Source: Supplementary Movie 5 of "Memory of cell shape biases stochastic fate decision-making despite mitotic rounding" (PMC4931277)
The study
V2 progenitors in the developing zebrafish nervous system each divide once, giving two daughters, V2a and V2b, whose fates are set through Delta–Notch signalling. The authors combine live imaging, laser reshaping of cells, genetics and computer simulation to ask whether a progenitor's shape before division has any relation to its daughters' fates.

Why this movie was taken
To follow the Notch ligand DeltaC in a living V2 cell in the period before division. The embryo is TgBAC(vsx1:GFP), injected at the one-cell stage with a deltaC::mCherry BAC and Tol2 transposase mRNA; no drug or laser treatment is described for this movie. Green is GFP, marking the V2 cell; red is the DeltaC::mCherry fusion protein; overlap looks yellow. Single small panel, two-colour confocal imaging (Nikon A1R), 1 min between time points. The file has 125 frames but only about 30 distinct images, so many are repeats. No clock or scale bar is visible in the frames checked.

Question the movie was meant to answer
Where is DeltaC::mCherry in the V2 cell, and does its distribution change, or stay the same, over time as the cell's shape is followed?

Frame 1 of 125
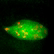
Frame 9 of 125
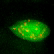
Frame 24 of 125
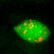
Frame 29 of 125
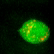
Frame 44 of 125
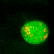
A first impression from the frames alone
A DeltaC bias outlasts both the elongated shape and every visible ligand cluster. Seen: the tip cluster, flank pair, blunt-end patch, strands, ring and chain each last only a few minutes, and the tapered shape is gone by about frame 35. The formerly tapered half nevertheless keeps the larger part of visible DeltaC at almost every time point, as estimated in the notes. Inference: the bias is unlikely to sit in one anchored store. It could come from a biased microtubule or Golgi/endosome position, a cortical cue left from the old shape, or slow exchange across an organelle-excluding centre. This resembles a memory of interphase shape carried into mitosis.

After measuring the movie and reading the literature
Fate signal stays lopsided after cell rounds up
In the one zebrafish nerve-cell progenitor filmed, the signal protein DeltaC stayed more abundant on the formerly pointed side in all 22 images before division, as the paper's own 'shape memory' model expects.

What cannot be tested comes first: this is one cell in a 2D image, with no vesicle, cortical or chromatin marker, and no other opened movie follows DeltaC through rounding (0 of 2). Cause and mechanism are therefore inference.

A V2 progenitor is pear-shaped, rounds up and divides. The first reader saw that DeltaC stays richer on the formerly pointed side after the shape and every visible cluster have gone.

The first half holds. The movie has 25 distinct images. In 22 of 22 up to frame 104 the old tapered half carries more DeltaC than its area predicts (0.54-0.66, mean 0.60), while cytoplasmic GFP divides evenly. It holds at four red thresholds, and a pixel shuffle gives 0.500. How surprising this is depends on how fast the pattern renews: rotation tests give p from 0.0006 with 4-min blocks to 0.055 with one 16-min block. The second half is too strong: fine pattern correlation is still 0.25 after 8 min, and a diffuse left patch is visible over much of rounding.

The bias is not constant. For the brightest red it halves from the first two images to min 6-13, then partly recovers (0.172, 0.086, 0.123); for all red it starts and ends near 0.04. This early fall agrees with the paper's account of spreading. In a first draft I argued that the fall in the paper's distance index mostly reflects tip retraction; the geometry-free measure falls by 50% where the index falls by 63%, so I withdraw that. Geometry contributes only in part.

The best reading is the paper's own: ligand gathered by the tapered shape is not fully mixed before division. Fig 8 says 'Residual biased delta localization despite mitotic rounding', and Fig 5c shows this same cell. Fixed cells, laser reshaping and drugs support shape as the origin of the initial bias. The reader's microtubule idea is weakened, not excluded, by the bias remaining after nocodazole before rounding. An endosomal route, known for DeltaD in radial glia, is untested here; the paper's sections show DeltaC at the rim.

What is left as new is small: a signed side share through rounding, not plotted in the figures I opened, and a late recovery of the bias in 1 of 1 cell that might mean a maintained cue or plain fluctuation. Division runs obliquely, so the upper-left daughter gets only a modest excess, 0.52-0.59 of red on 0.46-0.49 of area.

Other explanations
1. Maintained or re-established cue (cortex, actomyosin, Par). For: bias recovers late; actin/myosin drugs remove interphase bias. Against: one cell; drugs not given in mitosis. 0.2.
2. Endosome, Golgi or centrosome-linked bias. For: DeltaD endosomes move to one side in mitotic zebrafish radial glia. Against: paper's sections show DeltaC at the cell rim; nocodazole does not abolish interphase bias. No marker here. 0.1.
3. Fixed tissue axis rather than past shape: inseparable in this cell; laser data argue against it as sole cause. 0.05.
4. Nucleus or spindle displacing puncta: red-poor core lies 2-8.5 px right of centre in 8/8 sampled images; may add to any of these, untested. Not given its own share.
5. Chance in one slowly changing pattern: p from 0.0006 to 0.055 according to block length. 0.1.

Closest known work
Nearest: PMC4931277 (opened, source): same cell and same claim of residual bias through rounding; what is left is only the signed side share over time in this 1 cell.
PMC12663461 (opened, passages): DeltaD endosomes go to the posterior side in mitotic forebrain radial glia with Pcm1/Par-3/dynein; differs in cell, ligand, endosomal pool and tissue axis.
PMC11006876 (opened, passages): Sara endosomes on asymmetric spindle microtubules in spinal precursors; no DeltaC or past shape in passages read.
PMC7521479, PMC4910015 (abstracts only, not opened): interphase axis remembered through rounding for spindle orientation, not a fate ligand.
PMC5283809 (commentary linked to the source) could not be opened.

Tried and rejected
Bleed-through or thickness: green share 0.48-0.52. Bleaching: total red 16.5k-20.2k. Thresholds: centroid x-offset points left in 21-22 of 22 for all 12 combinations. Bounding-box midline instead of centroid: still above area share. Pixel shuffle: 0.500. Repeats: distinct images only. My own draft claim that d falls mainly by tip retraction: not supported. All clusters short-lived: only partly. Daughter inheritance: upper-left daughter 0.52-0.59 of red on 0.46-0.49 of area, modest, fate not shown.

